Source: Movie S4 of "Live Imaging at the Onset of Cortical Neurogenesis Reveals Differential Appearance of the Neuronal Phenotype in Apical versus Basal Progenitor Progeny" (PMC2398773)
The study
The authors film neural progenitors in slices of embryonic mouse dorsal telencephalon around the onset of neurogenesis. They compare apical progenitors, which divide at or near the ventricular (apical) surface, with basal progenitors, which divide on the basal side of the ventricular zone, in polarity, division and daughter cells.

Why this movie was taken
To see the whole outline of a basal progenitor, including any processes. Heterozygous Tis21-nucGFP embryos (nuclear GFP in neurogenic progenitors) were electroporated in utero at E12.5 with GAP43-GFP, a general plasma membrane marker, and sliced (500 µm) at E13.5. Two-photon microscopy; GFP is shown in white. Single panel, 47 frames, 10 min apart; each is a maximum projection of the focal planes (2.5 µm steps) showing the cells of interest. The apical surface is probably at the bottom, as in the paper's figures. Arrowheads in the first frame are green, although the caption mentions a red one marking the apical contact. No clock or scale bar is visible in the frames supplied.

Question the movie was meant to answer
What are the shape and ventricular contact of a basal progenitor around the time of its division, and what do its daughters look like?

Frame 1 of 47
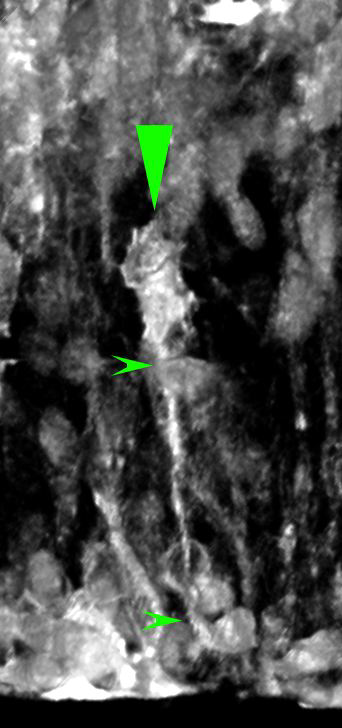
The tissue is the early cortical wall, where apical progenitors span the neuroepithelium, anchor to the ventricle by adherens junctions, and shuttle their nuclei up and down to divide at the apical surface. Some of their daughters become basal progenitors, which move away from the ventricle, lose apical attachment and divide deeper in the tissue, mostly producing neurons, as known from other work. The movie asks whether such a cell still holds an apical process as it nears division, and what its daughters inherit. GAP43-GFP outlines the membranes of the electroporated cells, while Tis21-nucGFP should light nuclei committed to neurogenic division; both are GFP, so only location within the cell separates them.

The marked cell is probably still in interphase: its soma lies well away from the ventricle and is elongated and ruffled with short protrusions, not rounded for mitosis. It extends a thin, slightly varicose process toward the ventricle, traceable between the arrowheads to among the crowded cells near the surface. True apical contact is not certain, because the projection overlays neighbouring membranes there. No long basal process is evident. Near the ventricle, rounded cells, one a clear membrane ring, could be apical progenitors in or near mitosis, but one frame cannot establish that.

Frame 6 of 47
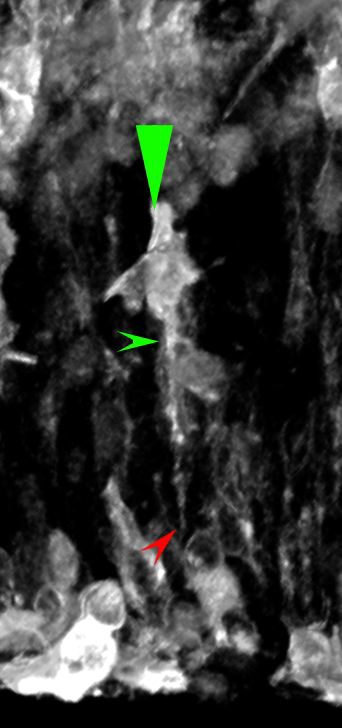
The basal progenitor appears to be withdrawing its apical process over these 50 minutes, probably losing its hold on the ventricle. The process first ran in among the cells near the surface; it then thins, its traceable end shifts basally over the last 20 to 30 minutes, and only a fine thread now reaches the authors' apical arrowhead, well short of the ventricle. Adherens-junction release with actomyosin-driven constriction, as known for delaminating cortical cells (PMC7892903), would fit, but neither is visible. Because neighbouring cells also change abruptly in the last frame, a shift in projected planes could hide a finer distal strand.

The soma barely moves but reshapes: its ruffled basal end tapers into a short protrusion and a pointed sheet extends sideways, suggesting active cortical actin. It has not rounded, so it is probably still in interphase. The ring-like cell near the ventricle persists without visible division, weakening the earlier suggestion that it was mitotic.

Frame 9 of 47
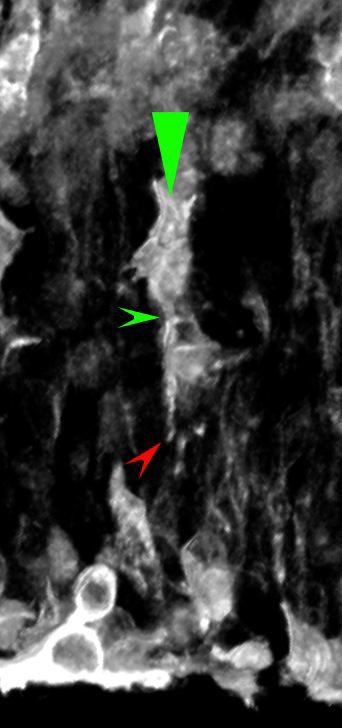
The basal progenitor continues to withdraw its apical process. The traceable part shortens by about a third over 30 minutes, mostly in the first 10, then regains part of that loss before shortening again. It now ends well short of the ventricle, just past a neighbouring cell body that it runs alongside. This stop-and-go shortening would fit contraction of the process after apical release, perhaps by actomyosin. However, a strand too thin or too deep to detect could still run on toward the surface.

The soma keeps its place beside that neighbour, so the shortening is not simply the cell body being drawn apically. Its side sheet shrinks to short spikes while its basal end splits into two prongs, showing that protrusions still turn over within tens of minutes. The cell remains elongated, with no sign of mitotic rounding, so process loss appears to precede division.

At the ventricle, two stacked cells now show membrane rings around dim interiors, suggesting little Tis21-nucGFP there; neither visibly divides.

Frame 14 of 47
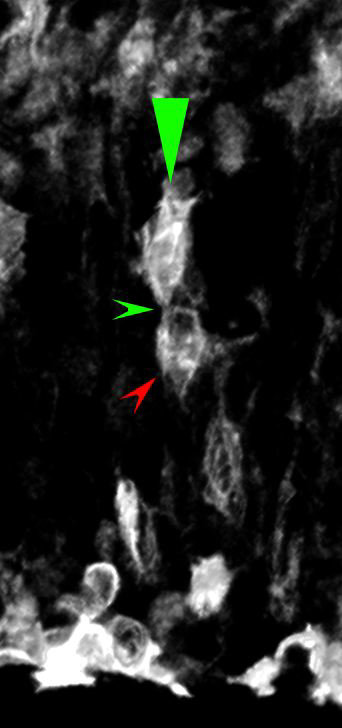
The basal progenitor keeps withdrawing its apical process, which by the end of these 50 minutes is roughly a quarter of its length at the start of the movie and ends against its apical neighbour. The traceable length falls by nearly half, steadily for 30 minutes, then with a slight lengthening before a larger final drop. Its soma barely shifts relative to that neighbour, so the process is shortening toward the cell body, probably by contraction after losing apical adhesion. The last step is the least certain: the process now overlaps the neighbour's edge, and much of the surrounding tissue has left the projection.

The soma first pushes out a broad side sheet and a longer basal extension. The extension retracts within about 20 minutes, and by the end the sheet has shrunk to a ragged fringe on a smoother spindle. This simplification could precede mitotic rounding, but the cell is still elongated and its basal end still forked.

The oval cell just apical to it is not a daughter; that neighbour was already there, and its outline has only become clearer. The ventricular cells shift in appearance without a traceable division.

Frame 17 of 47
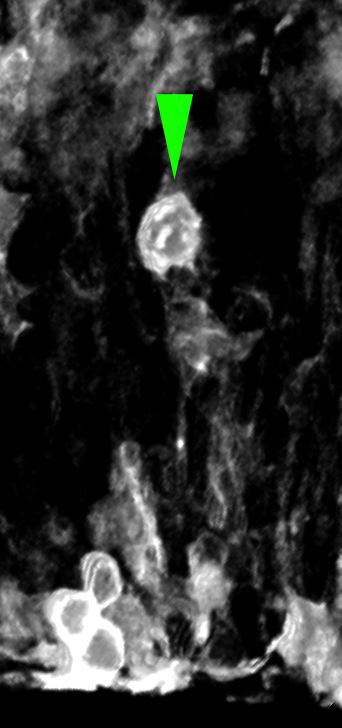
The basal progenitor rounds up, probably entering mitosis, after pulling in the last detectable part of its apical process. The process still runs alongside the neighbouring cell for the first 10 minutes, then shortens abruptly to a small tip as the soma swells around a smooth, rounded nuclear region and loses its last side spike. By the next frame the cell is nearly spherical, with only tiny apical spikes and no traceable process. Process loss and rounding therefore finish together, within about 20 minutes.

Cortical actomyosin tension with osmotic swelling is known to drive such rounding in other cells (PMC7423972). The nuclear disc has also given way to bright, patchy, curved signal, which could reflect nuclear envelope breakdown. Because the disc was dimmer than the cytoplasm and membranes around it, release of a bright nuclear store of Tis21-nucGFP is not evident; membranes folding over the cell, or a drift between projected planes, could produce similar contours. No cleavage furrow is visible.

The beaded thread now running toward the ventricle appears to belong to the neighbour. The ring-shaped ventricular cells appear abruptly, then persist, more likely a change of planes than division.

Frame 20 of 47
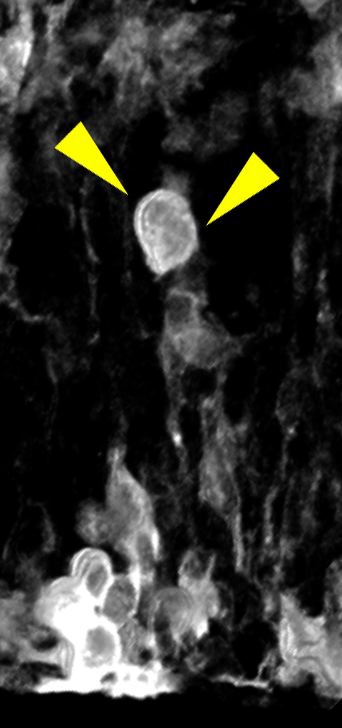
The basal progenitor stays rounded with no traceable apical process for about 20 minutes, then becomes oval, probably as mitosis moves toward or through cell division. The last small apical spikes smooth away within 10 minutes, and the bright internal patches fade into a more even signal, with no separate nuclear disc returning. That fits a cell whose nucleus has dispersed for mitosis, although the shared GFP signal and the membranes stacked over the cell in projection cannot prove it.

In the latest frame the cell lengthens, mainly along the apicobasal axis, and tapers slightly at its apical end. The authors now place two arrowheads on either side of it, probably marking two daughters, but no furrow or separating membrane can be resolved. Daughters overlapping in depth could hide the boundary in this projection; the nested contours on one side may simply be stacked focal planes.

A dim tuft persists at the basal pole, but whether it belongs to this cell is unclear.

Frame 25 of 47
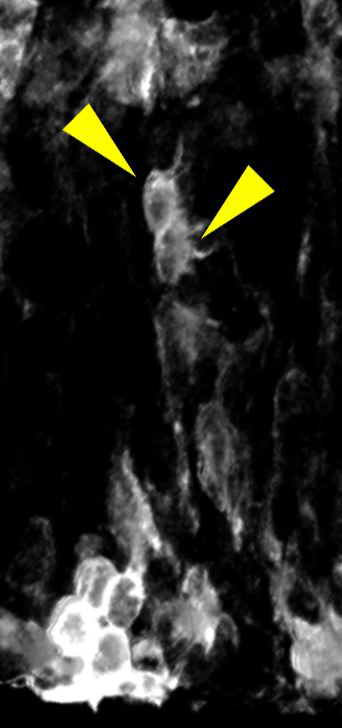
The basal progenitor completes its division, and both daughters begin remodelling into process-bearing cells. Within 10 minutes the oval cell becomes two rounded cells of similar size with a clear membrane boundary, supporting mitosis and showing that the oval shape came just before or during cleavage. That puts separation about 40 minutes after the mother became round. The daughters lie stacked along the apicobasal axis, slightly obliquely, so cleavage was roughly parallel to the ventricle in this projection.

Small blebs sit at the outer poles as the cells separate, common at mitotic exit in other cells. A dimmer, rounded interior, probably a reformed nucleus, is clear first in the basal daughter and within 10 to 20 minutes in both, while their outlines become angular as the mitotic cortex relaxes. The apical daughter briefly puts out a ragged tuft toward its apical neighbour, reduced to a short foot 10 minutes later.

Both then elongate: the basal daughter sends out a thin basal spike, longer in the current frame but from a different spot, while the apical daughter extends short side filaments. These are probably new actin-based protrusions, because the mother had no traceable process to pass on. Neither daughter shows a process to the ventricle. They stay in contact, and their fate cannot yet be read.

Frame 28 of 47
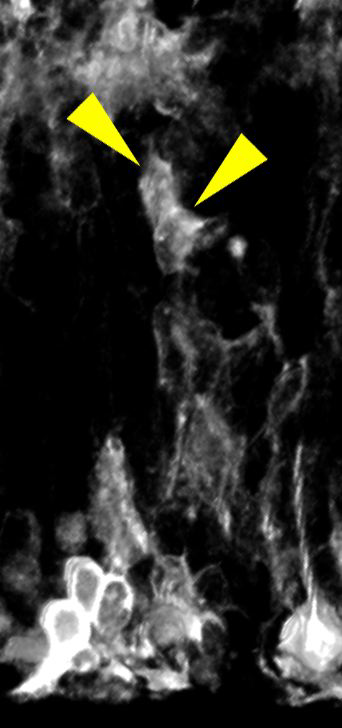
The two daughters stay in contact and keep turning over their protrusions, without building a lasting process toward the ventricle. The basal daughter's thin spike gives way within 10 minutes to short, fine spikes, then the whole basal end tapers into a cone that shortens again by the current frame. The apical daughter's side filaments shrink to a blunt stub, then regrow over 20 minutes into a broader, forked or sheet-like extension. Its apical end briefly narrows to a point, then becomes blunt again. This suggests exploratory actin dynamics like the mother's before mitosis, rather than stable polarity. Both daughters behave similarly so far, which does not reveal their fate. The small round body beside the extension appears only now, and its origin is unclear.

At the ventricle, a rounded cell now shows a long, thin process running basally, probably an apical progenitor, in contrast to the processless basal mother at division. The process's sudden appearance probably reflects a change of projected planes rather than growth.

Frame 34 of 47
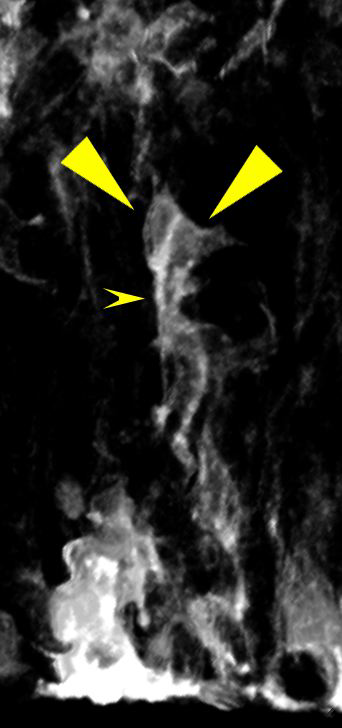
The two daughters remain together, and one of them now appears to have a process pointing toward the ventricle, at the authors' small new arrowhead. For 50 minutes they stay stacked along the apicobasal axis while their protrusions turn over: the apical daughter's side extension lengthens and branches, a slender curved process springs from its apical end and is gone 10 minutes later, and the side extension then shortens and grows again into a pointed sheet. The basal daughter's end blunts and re-tapers. From about the second frame of this interval the apical neighbour's narrow basal tip meets the apical daughter, briefly as a bright bridge, so the two cells are probably touching.

In the last 10 minutes the boundary between the daughters turns from roughly crosswise to steeply oblique, so they lie partly side by side, and a bright strand leads apically from it. New process outgrowth would fit, and would mean apically directed growth can restart after the mother lost her process. However, the ventricular cells and the neighbour change abruptly in the same step, so altered projected planes may have revealed an existing process or exaggerated the rearrangement. The strand also merges with the membranes of the neighbour that was already touching the pair, so its length, its parent daughter and any ventricular contact remain unclear.

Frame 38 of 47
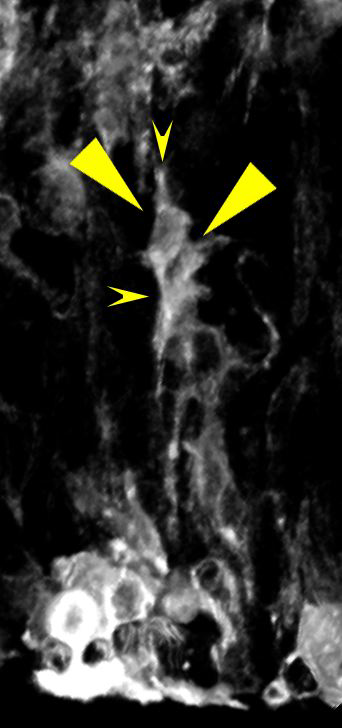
The more basal daughter is polarising along the apicobasal axis: it builds a distinct basal process while the strand toward the ventricle persists. Its basal end sharpens from a blunt cone into a slender process over about 20 to 30 minutes, briefly forked at the tip like a small growth cone, then holds its length. Unlike the earlier spikes, it stays at the same site, so microtubules may now be stabilising what actin protrusion began, though neither is visible.

The apical strand varies in thickness and traceable length but recurs in every frame, making a pure projection artefact less likely. It probably belongs to this same daughter, which would then be bipolar; overlap with its sister and the neighbour leaves this open, and no ventricular contact can be followed.

The sister's side extension thins and shortens while small knobs turn over, so the two daughters now differ in shape. A bipolar form would suit a migrating young neuron, but a progenitor can look similar, so fate remains unknown.

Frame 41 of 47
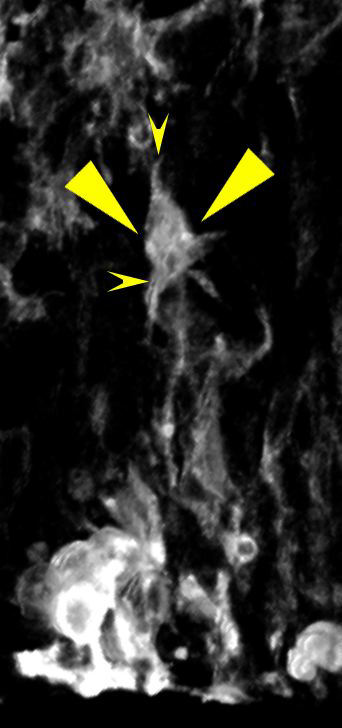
The basal daughter is holding a bipolar shape, but its apically directed process is still being remodelled and does not visibly reach the ventricle. The process is clearest 10 minutes into the interval, when it runs as a straight, tapering extension past the sister from the basal daughter's own apical end, which strengthens the earlier assignment. Its bright part then shortens by more than half in one step and changes little afterwards; a faint thread runs on beyond it for a further 10 minutes and then mostly fades. Retraction that leaves a thin distal strand would fit, although part of the process may simply have left the projection. The basal process bends and straightens at the same site without clear growth, and the soma smooths into a teardrop, so this axis is proving more durable than the early spikes.

The sister stays pressed against it and remains multipolar: its side extension persists, while a blunt knob near its apical end forks and then draws out into a thinner, oblique process. The sisters thus differ in shape, but this could reflect timing rather than fate.

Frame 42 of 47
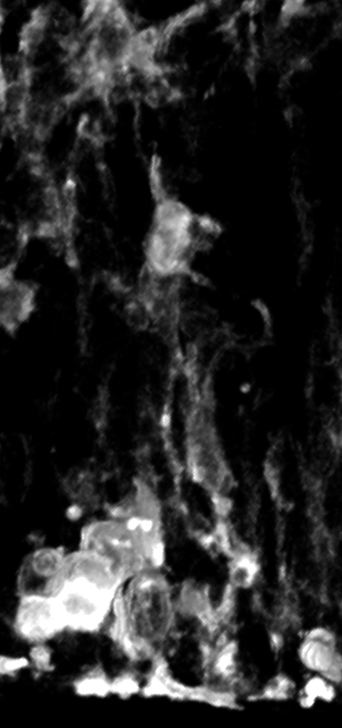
The daughter pair looks more compact, with its basal process still in place but only a dim smear where the process toward the ventricle had been. The basal process now rises as a slender rod from a rounded soma instead of tapering out of it, and its tip has hardly moved. This fits the earlier idea that this process is the more stable one. The apical process, already shortened in the last interval, may have retracted further in these 10 minutes. However, neighbouring cells and the ventricular cluster also change abruptly and the smear still lies along its former course, so a shift in projected planes is at least as likely and could also smooth the soma's outline. The authors' arrowheads are gone from this frame, so the cells' identities now rest on their continuity with the last one.

The boundary between the sisters is no longer clear, probably because they overlap in depth. The side extension has become a blunter, knobbed protrusion and the oblique process is fainter, consistent with continued turnover. Rounding this soon after division, with processes still present, is weak evidence for another mitosis. The newly distinct oval cell near the ventricle cannot be called a division product.

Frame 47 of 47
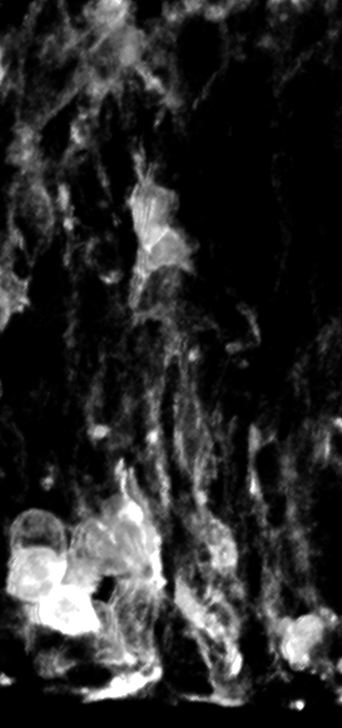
The basal daughter keeps its bipolar axis to the end of the movie, while its soma moves or spreads into the base of its basal process. The free part of that process shortens by roughly 40% because the broad part of the soma advances, while the tip keeps nearly the same reach. Nuclear or somal movement into the process would fit, but so would flattening of the cell. The process bends and tapers for about 30 minutes, a bright knob then appears at the soma's basal shoulder, and it ends as fine, forked spikes above a broadened soma.

The apically directed process is traceable again after 10 minutes and persists as a short, frayed taper, so full retraction now looks less likely than temporary loss from the projected planes. It still ends well short of the ventricle. It runs along the basal daughter's side of the boundary between the sisters for most of the interval; at the end, where the cells overlap, its owner is less certain.

The sister becomes a compact, angular cell on the apical side, its side extension reduced to a blunt corner; a sharp boundary separates the two again, first steeply oblique and finally more crosswise.

Near the ventricle, a bright cell shows a strand running to the surface for part of the interval, probably an apical attachment. The basal mother had no detectable attachment at division, and her daughters show no ventricular contact. Their shapes alone cannot establish neuronal fate.

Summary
Apical progenitors remain anchored at the ventricle, whereas basal progenitors are known to detach and divide deeper, typically into a pair of neurons (PMC7892903). Here a basal progenitor begins (0 min) with a ruffled, elongated soma and a thin process reaching among cells near the ventricle. The process shortens intermittently over about 150 minutes while the soma keeps its place beside its neighbour, so the process contracts toward the cell body; apical release and actomyosin pulling are probable but unseen. The cell rounds at about 150–160 min with no traceable process, becomes oval at 190 min and is two similar-sized cells by about 200 min. Loss of a distinct nuclear disc fits nuclear envelope breakdown, but that disc was dimmer than its surroundings, so Tis21-nucGFP gives no clear support.

The daughters soon lose their round shape and extend short-lived protrusions. From about 330 min one carries an apically directed strand, and by about 360 min a persistent basal process. It stays bipolar to 460 min, its soma finally advancing or spreading into the basal process, while its sister, multipolar for hours, becomes compact. Projection changes repeatedly obscure fine processes.

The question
The movie answers this partly. Before mitosis the basal progenitor is elongated, with short protrusions, no evident long basal process and one long apical process (frame 1). True ventricular contact is uncertain because crowded membranes overlap its end. The process withdraws (frames 4–17), and the cell is rounded without a detectable process from frames 17–19, then oval (frame 20), before the daughters separate. This is the clearest result, although a strand too thin or outside the projection cannot be excluded. The daughters begin similar in size and stacked along the apicobasal axis (frame 21). Later one is bipolar and the other multipolar, then compact (frames 38–47). Neither shows ventricular contact, and their fate is unresolved. In a companion movie of the same study, the daughters of a basal division that become Tubb3-mGFP-positive neurons also grow processes toward the ventricle, so a bipolar daughter is compatible with a young neuron but does not prove one.

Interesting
First, the process withdraws in steps, with brief lengthening, while the soma hardly moves. Local contraction could alternate with adhesion to neighbours. I am moderately confident of the shortening, but not of the pauses. Imaging labelled myosin and a junction marker in sparsely labelled cells, with blebbistatin or laser cutting of the process, would test this.

Second, one daughter builds an apicobasal axis after its mother rounded without a traceable process. Its basal process outlasts earlier spikes, perhaps through microtubule capture. I am fairly confident of the basal process, less so of the apical one, which appears where a neighbour already touched the pair and varies in traceable length. Centrosome and EB3 imaging in thinner z-steps could show whether internal polarity precedes outgrowth.

Third, the sisters separate with similar sizes but later differ in shape, and their boundary reorients. This could reflect different fates, different timing or mutual contact. Confidence is low with one pair. Longer tracking of many pairs, followed by Tbr2, Tbr1 and βIII-tubulin staining, would distinguish fate from timing; ablating one sister would test contact.

